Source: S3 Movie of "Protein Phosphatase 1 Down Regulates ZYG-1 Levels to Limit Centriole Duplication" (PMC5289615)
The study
The authors work with early C. elegans embryos and ask how protein phosphatase 1 (PP1) and its conserved regulators relate to centriole duplication and to ZYG-1, the worm homolog of the kinase Plk4, which is needed to build new centrioles.

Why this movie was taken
It shows a living zyg-1(it25); szy-2(bs4) double mutant embryo, to be compared with companion movies of a wild-type embryo and a zyg-1(it25) single mutant. zyg-1(it25) is a temperature-sensitive allele; szy-2(bs4) is a splice-site mutation in the gene for inhibitor-2, a PP1 regulator. GFP::tubulin (green) reports microtubules, including spindles and their poles; mCherry::histone (red) reports chromatin. Single panel, live imaging; the methods describe a spinning disk confocal microscope. The matching figure used embryos grown at 24°C, the restrictive temperature for zyg-1(it25); the movie caption does not repeat this. Frame interval and scale are not stated, and no clock or scale bar is visible in the two frames seen.

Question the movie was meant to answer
Do centrioles duplicate in this double mutant, judged by the form of the spindles in the early divisions?

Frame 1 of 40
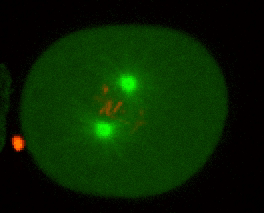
This is a one-cell C. elegans embryo preparing its first mitosis. Normally the sperm brings in two centrioles, which separate, and each organises a centrosome. Each centriole then templates a daughter under the control of ZYG-1, so both cells of the two-cell embryo inherit a pair and can build a bipolar spindle. If duplication fails, each daughter gets a single centriole and forms a monopolar spindle. The two poles of the first spindle therefore mainly reflect paternal centrioles; the second division is the real test of whether impairing inhibitor-2, and so altering PP1 regulation, lets the weakened ZYG-1 support duplication.

The embryo is now in late prophase or early prometaphase. GFP::tubulin marks two compact, similarly bright centrosomes with short, faint asters on opposite sides of the chromatin. mCherry::histone shows condensed, rod-like chromosomes still scattered between and beside them, with no metaphase plate. Tubulin is not clearly excluded from the chromosome region, so the nuclear envelopes are probably breaking down. The pole axis lies steeply across the embryo's long axis, so the spindle has yet to align with it if it divides as wild type does. The compact chromatin at one end is probably a polar body, which would suggest that end is anterior.

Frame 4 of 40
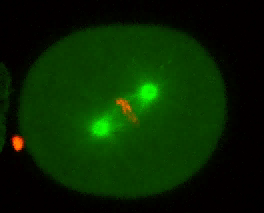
The embryo has gone from prometaphase to metaphase or close to it, building a bipolar first spindle. Microtubules from both centrosomes have captured the condensed chromosomes: GFP::tubulin now shows faint fibres running from each pole toward the chromatin, and the scattered mCherry::histone rods have gathered into a narrow, slightly bent plate midway between the poles. Tubulin filling this region supports the earlier inference that the nuclear envelopes were breaking down. In worms the chromosomes are holocentric, so each can attach along its length and lie flat in the plate.

While the plate formed, the spindle also turned by roughly 25 degrees toward the long axis. Its poles first drew about 7% closer, then moved apart to about 10% beyond their starting distance, as expected if chromosome capture briefly outweighs outward pulling, although tilt could contribute. In wild-type embryos, dynein at the cortex pulls on astral microtubules to turn the spindle; the same machinery is probably acting here, though alignment is still incomplete.

Both poles remain similar in size and brightness, but they still say little about duplication.

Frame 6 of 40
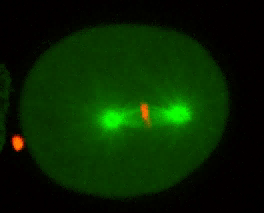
The embryo has finished lining up its chromosomes and is now placing the spindle for an asymmetric division. The spindle has turned about 30 degrees more, at a steady rate, and now lies almost along the long axis. It has also lengthened slightly and moved off centre, away from the presumed polar body by roughly a tenth of the embryo's length, with most of that shift coming late in the interval. In wild-type embryos, GPR-1/2 and LIN-5 at the posterior cortex recruit more active dynein, which pulls harder on astral microtubules at that end. The same bias probably works here, supporting the anterior–posterior reading, so this polarity output looks intact in the double mutant.

mCherry::histone forms one tighter, straighter plate midway between the poles, with GFP::tubulin fibres on both sides. Sister chromatids have not visibly separated, so this is metaphase, with anaphase probably near. Tubulin around each pole cannot show whether a daughter centriole is forming inside.

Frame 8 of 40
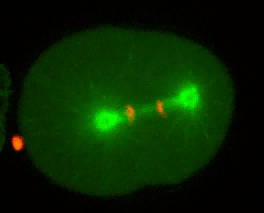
The embryo has entered anaphase and begun cytokinesis. Separase has presumably cut cohesin, and mCherry::histone now forms two compact, well-separated sets with no obvious lagging chromatin. The sets first moved apart faster than the poles, shortening the chromosome-to-pole gap; then both separated by similar amounts, so spindle elongation (anaphase B) took over. GFP::tubulin marks a thin central spindle between them.

The posterior pole moved farther than the anterior one and swung sideways, tilting the spindle by about 10 degrees. Its aster has broadened and flattened, with fibres reaching toward the cortex, as expected if posterior cortical dynein pulls harder. The cortex is indenting on both sides, more deeply on one, near the spindle midzone, where astral and central-spindle signals probably focus RhoA and myosin.

Both centrosomes now have dimmer centres, consistent with microtubules surrounding centrosomal material, but this does not reveal centriole number. Segregation through one bipolar division works; duplication remains untested.

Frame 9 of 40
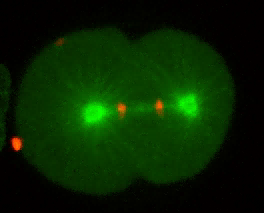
The embryo is in late anaphase, elongating its spindle while the cleavage furrow bites in. The mCherry::histone sets and the poles have separated by about the same amount, so the chromosome-to-pole gap has barely changed: anaphase B is now doing the work, probably through dynein pulling on astral microtubules. Most of the lengthening came from the anterior pole moving outward. The posterior pole mainly swung sideways, reversing the tilt by roughly 10 degrees, consistent with the rocking that uneven cortical pulling causes in wild type.

Both furrows have deepened, especially the one that lagged. They lie near the spindle midzone, posterior to the embryo's middle, so the anterior cell should be larger. A faint histone spot at the anterior cortex is probably the second polar body coming into focus, which would support the axis assignment.

The posterior aster stays flattened and looks dimmer. Neither feature reveals centriole number; the next division must.

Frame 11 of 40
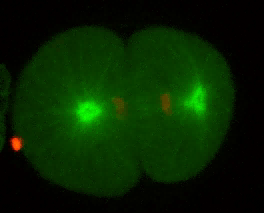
The embryo is passing from late anaphase into telophase, and its posterior centrosome is being pulled out of shape. GFP::tubulin there has spread into a tall triangle, broadest toward the posterior cortex, while the anterior centrosome stays rounder with a dimmer centre. In wild type, cortical dynein pulling on astral microtubules stretches and tears the pericentriolar material as it weakens at mitotic exit, and the posterior one spreads mainly across the embryo's short axis (PMC5829501); the same is probably happening here. The stretched shape is therefore not evidence of two centrioles.

Both poles have moved outward by similar amounts, so elongation now comes from both ends. Both have also pulled ahead of their chromatin, more at the anterior, and central-spindle tubulin has faded. The mCherry::histone masses have become broader and dimmer, probably because chromosomes are starting to decondense. The first polar body stays bright, arguing against general bleaching, although a focus change could contribute.

Both furrows have deepened on a slightly oblique plane, but a cytoplasmic bridge still appears to join the future AB and P1 cells.

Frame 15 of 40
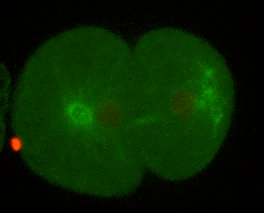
The embryo is leaving mitosis: it is rebuilding nuclei, dismantling its mitotic centrosomes and nearing the end of cytokinesis. The mCherry::histone bars first rounded up, then enlarged into dim, even discs, consistent with decondensation inside newly sealed, importing nuclei. AB's nucleus nearly closed the space to its centrosome by swelling: the two shifted anteriorly together, with their centres staying equally far apart. P1's nucleus also moved closer to its centrosome, probably through dynein and ZYG-12 at the nuclear envelope.

GFP::tubulin asters have faded as falling CDK-1 and PLK-1 activity presumably lets phosphatases disassemble the pericentriolar material. The anterior centrosome opened into a hollow ring, whereas the posterior one stretched further and broke into several patches along the cortex, continuing the asymmetric pulling. These patches are probably torn pericentriolar remnants with attached microtubules, so neither they nor the single ring counts centrioles.

A short, oblique tubulin bundle has appeared between the nuclei, in line with the furrows. It probably marks central-spindle microtubules gathered into a midbody as AB and P1 separate, although the unlabelled membrane leaves closure unconfirmed.

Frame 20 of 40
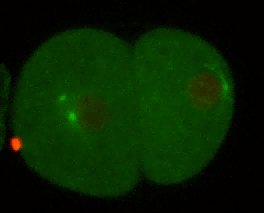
The embryo has entered the second cell cycle, and AB gives the first sign that duplication may have worked. As its hollow centrosome collapsed, two compact GFP::tubulin foci emerged and then moved slightly apart, the brighter one against the nucleus. They persisted and sharpened while the surrounding material vanished, so they are probably two centrosomes, each built on a separated centriole, rather than torn remnants. Without duplication, AB should inherit only one centriole. The spindle must still confirm this.

P1 is unresolved. Its patches disappeared, supporting the remnant interpretation, and left one clear focus squeezed between nucleus and posterior cortex, now with curved microtubules along the nuclear envelope. A second centrosome could be close by or out of focus, or may not exist.

Both nuclei moved toward their centrosomes, probably by dynein at the envelope, and swelled by roughly a quarter or more in diameter, as expected of importing interphase nuclei. The midbody-like bundle faded early, and AB and P1 press together more broadly.

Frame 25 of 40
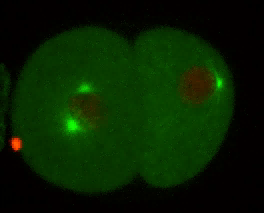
AB is preparing for mitosis with two working centrosomes, which strengthens the case that duplication succeeded there. The fainter focus first reached the nuclear envelope, then both spread around the nucleus until they sat roughly 135 degrees apart, up from about 40. In wild type, dynein at the envelope and cortical pulling drive this separation; both probably act here. GFP::tubulin rose at both foci, as expected when PLK-1-dependent growth of pericentriolar material increases microtubule nucleation. The original brightness difference persists, perhaps from unequal maturation or focus.

AB's nucleus has lost its smooth outline beside the centrosomes, and its mCherry::histone has become patchy, suggesting late prophase condensation and perhaps the start of envelope breakdown. P1's nucleus is still round and has grown a little, so AB leads, as in wild type.

P1's focus brightened and drew slightly away from the posterior cortex with its nucleus, but remains single and elongated. An overlapping or out-of-plane partner could be hidden, so P1's duplication stays unresolved.

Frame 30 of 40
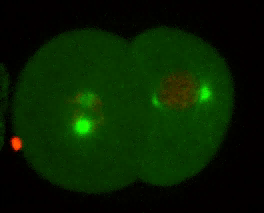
P1 now reveals a second centrosome, so duplication probably succeeded there too. A smaller GFP::tubulin focus appeared over the nuclear edge, then ran along the envelope to the anterior side, now roughly 150 degrees from the brighter posterior one. It was probably hidden above or below the nucleus rather than newly made. Its steady travel suggests a working centrosome carried by dynein. The pair has come to lie near the long axis as the nucleus moved about half its diameter toward the cell centre; in wild type, cortical dynein centres and rotates this complex. P1's mCherry::histone is grainier inside a still-round nucleus, consistent with prophase.

AB has entered prometaphase: its nuclear outline is gone, and histone lies in fragments around the poles. One centrosome grew and brightened, while its partner faded almost completely, then returned broad and dim beside chromatin. With the projected gap shortened, a spindle tilting through the focal plane is likelier than centrosome loss. Bipolar attachment remains unconfirmed in both cells.

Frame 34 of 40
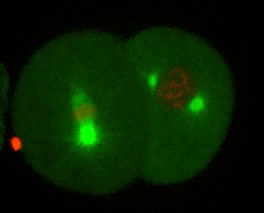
AB has now built a bipolar second-division spindle, the strongest evidence so far that centrioles duplicated during the first cycle. Its scattered mCherry::histone fragments drew together into a compact mass between the two GFP::tubulin poles, and tubulin extends from both sides to the chromatin, as expected for prometaphase to metaphase. One pole stays broad and dim, but it brightened briefly and the projected pole gap shrank, then lengthened. That supports a spindle tilting through the focal plane over a lost centrosome, although truly unequal poles remain possible. A monopolar spindle should not hold chromatin between two opposed poles.

P1 is in late prophase. Its histone resolved into condensed threads inside a still-round, tubulin-poor nucleus, suggesting a largely intact envelope. Its smaller centrosome brightened, and the pair now sits almost opposite across the nucleus. The pair also swung steadily about 35 degrees, away from the long axis, probably through unbalanced dynein pulling on astral microtubules; final alignment is undecided. P1's two centrosomes predict a bipolar spindle, still unformed.

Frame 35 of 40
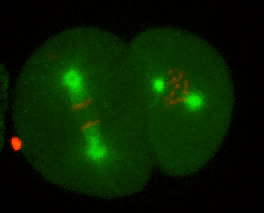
AB has entered anaphase on a working bipolar spindle, so the functional test of duplication is passed in this cell. Its single mCherry::histone mass has become two parallel, well-separated bars with no obvious bridge or lagging chromatin. Separase has presumably cut cohesin, and each set is joined to its own pole by GFP::tubulin fibres. The poles are now similarly bright and twice as far apart in projection. Both chromosome-to-pole gaps also look longer, so part of this gain is probably the spindle tilting into focus, and the rest anaphase elongation. That also makes the earlier pole inequality mostly a focus effect. The spindle lies across the long axis, as in wild-type AB.

P1 has probably broken down its envelope and begun prometaphase: the round nuclear haze of histone is gone, leaving condensed threads in a smaller area between the centrosomes. These have drawn about a fifth closer, as expected once the nucleus no longer holds them apart. Its spindle is not yet formed.

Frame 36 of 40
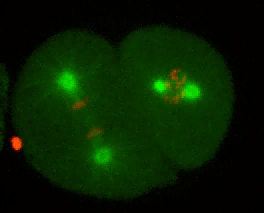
AB is driving its two chromosome sets apart mainly by anaphase B. The mCherry::histone bars are now nearly 50% farther apart, while the poles have gained about 12%. One chromosome-to-pole gap barely changed and the other shortened slightly, so sliding toward the poles probably contributes. The GFP::tubulin fibres behind the chromatin have thinned, and one pole has a dimmer centre, as in the first anaphase. No AB furrow is visible.

AB's spindle also skewed about 7 degrees as AB extended along one side of P1, and P1 shifted toward the other. In wild type, this skew sets the dorsal–ventral axis. Crowding of the elongating spindle by the eggshell was the older explanation; later work found that the rate of skew follows chiral cortical flows (PMC7394549). Flow is not reported here. The AB daughter beside P1 would probably become ABp.

P1 remains in prometaphase: tubulin has entered among its chromosomes, supporting envelope breakdown, and chromatin now abuts both centrosomes. They drew another fifth closer and swung about 15 degrees back toward the long axis, probably by cortical pulling. No metaphase plate has formed.

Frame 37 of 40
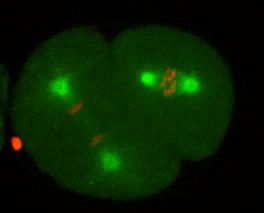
P1 now also builds a bipolar spindle, so both cells of the two-cell embryo show the form expected if centrioles duplicated in the first cycle. Its mCherry::histone threads have drawn off the centrosomes into a narrower band between them, still open in the middle. This suggests late prometaphase congression, or a plate seen slightly tilted. The poles have moved about 30% farther apart, reversing their earlier approach, mostly because the anterior one moved outward. Microtubule capture and outward spindle forces probably drive this, although tilt may contribute. P1 has yet to show that it can segregate chromosomes.

AB is now in almost pure anaphase B: its chromosome sets and poles separated by similar amounts, and both chromosome-to-pole gaps held steady. Its spindle skewed about 10 degrees more as AB pushed farther along P1's side, continuing the ABp-forming movement. AB's poles are more diffuse, and one is irregular, probably as cortical pulling deforms weakening pericentriolar material. AB's outer cortex has at most a faint dent, so furrowing is only just starting, if at all.

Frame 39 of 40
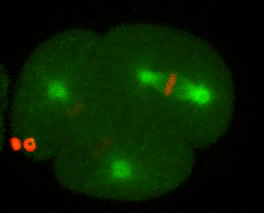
P1 has completed congression: its open band of chromosomes closed into a single straight plate, then stayed tight, so the gap seen earlier was probably chromosomes still aligning. The poles moved about 30% farther apart, mostly before the latest step, with the posterior one travelling farther. Sister chromatids remain together, so this is metaphase, with stronger posterior cortical pulling probably beginning to place the spindle for an unequal division. Spindle fibres reach the plate from both poles, strengthening the evidence that duplication supplied two working centrosomes. P1's segregation is still unseen.

AB has begun cytokinesis. A deep furrow cut in rapidly from its outer side, away from P1, midway between the poles, where astral and central-spindle signals probably focus RhoA. A bright, ring-like chromatin body came into view on AB's anterior surface and moved beside the first polar body. It is probably the second polar body, not a lagging chromosome. AB's mCherry::histone bars broadened and dimmed while P1's plate stayed bright, consistent with telophase decondensation, though focus may contribute. Spindle elongation continued with slight further skew, carrying the presumptive ABp farther along P1.

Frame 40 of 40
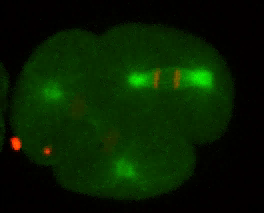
P1 has entered anaphase, so both cells of the two-cell embryo have now segregated chromosomes on bipolar spindles. Its mCherry::histone plate has split into two parallel bars with no obvious bridge or lagging chromatin. Both chromosome-to-pole gaps shortened by roughly a fifth, contributing more than the modest pole separation, so movement toward the poles leads, as in the first anaphase. The spindle also swung about 20 degrees, mainly as the posterior pole moved sideways, and that pole's GFP::tubulin flattened on its cortical side. Uneven dynein pulling probably causes both.

AB is further into telophase: its chromatin is rounder and dimmer, its centrosomes are fading, and a faint tubulin streak between the sets is probably central spindle. The outer notch looks shallower, probably as the daughters press together, and the presumed second polar body has moved toward it, possibly carried by cortical flow. Furrow closure is unseen.

Centrioles therefore very probably duplicated during the first cycle. The companion zyg-1(it25) embryo instead kept one centrosome in each cell and stayed monopolar. If both were at 24°C, that fits impaired inhibitor-2 compensating for weakened ZYG-1, but the movie cannot reveal how PP1 acts.

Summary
Sperm-derived centrioles organise the first two poles, but each later bipolar spindle normally requires ZYG-1-dependent duplication. Times are frame numbers because the frame interval is unknown. The one-cell embryo captured its chromosomes on a bipolar spindle (frames 1–4), then turned and shifted it toward the posterior (frame 6). It entered anaphase by frame 7 and was furrowing off-centre by frame 8, producing a larger AB and a smaller P1. Cortical pulling probably rocked the spindle and tore the posterior centrosome (frames 9–15) as nuclei re-formed. In the next cycle, two tubulin foci emerged in AB in frames 17–20 and separated around its nucleus by frame 25. P1's second centrosome came into view in frame 28 and lay nearly opposite the first by frame 30. AB built a bipolar spindle by frame 34, began anaphase by 35 and had a deep furrow by 38. P1 assembled its spindle around frame 37, reached metaphase by 38 and anaphase by 40. AB's spindle skewed about 25 degrees as it elongated beside P1, mostly before its furrow was clear, placing the presumptive ABp.

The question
Yes, centrioles very probably duplicated during the first cycle, in the lineages of both AB and P1. Both cells formed bipolar spindles and separated two chromosome sets: AB in frame 35 and P1 in frame 40, with paired centrosomes foreshadowing this from frames 18 and 28. The first spindle (frames 1–9) does not test duplication in the embryo. The companion movies frame the result: the wild-type embryo also makes bipolar spindles in both cells, whereas the zyg-1(it25) embryo builds a bipolar first spindle, then keeps a single SPD-2 focus in each cell and stays monopolar. This contrast supports suppression of zyg-1(it25) by szy-2(bs4), but rests on one embryo per genotype, different centrosome markers and a temperature the caption does not confirm. Centrioles are unlabelled, and the movie does not show whether PP1 changes ZYG-1's amount or activity.

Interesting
1. P1's centrosomes differed in apparent size, with the anterior one smaller in frame 35 and the posterior one still larger in frame 40. In the wild-type movie P1's poles were more alike, the anterior one slightly brighter at metaphase. Centriole age, late duplication or uneven pericentriolar recruitment could cause this. Confidence is low because focus also matters; volumetric imaging of SAS-4 and SPD-5 alongside wild type would test it.

2. P1's poles drew together by almost 40% around envelope breakdown (frames 34–36), then separated as chromosomes congressed (37–39). Wild-type P1's poles also approached, by about a fifth in a more coarsely sampled movie, and this embryo's first spindle dipped slightly. The approach is therefore probably normal: pole spacing reflects kinetochore microtubules pulling inward against astral pulling outward (PMC11634037). Whether it is exaggerated here is uncertain; faster three-dimensional pole tracking in each genotype would tell.

3. Chromosomes segregated without obvious bridges or laggards in all three divisions, whereas the companion embryo depleted of both PP1 catalytic subunits, GSP-1 and GSP-2, shows clear anaphase bridges. Impairing inhibitor-2 may thus reduce PP1 activity too little to disturb segregation, while still affecting centrioles. Confidence is moderate for these focal planes; more embryos, full z-stacks and an inhibitor-2 null would test it.

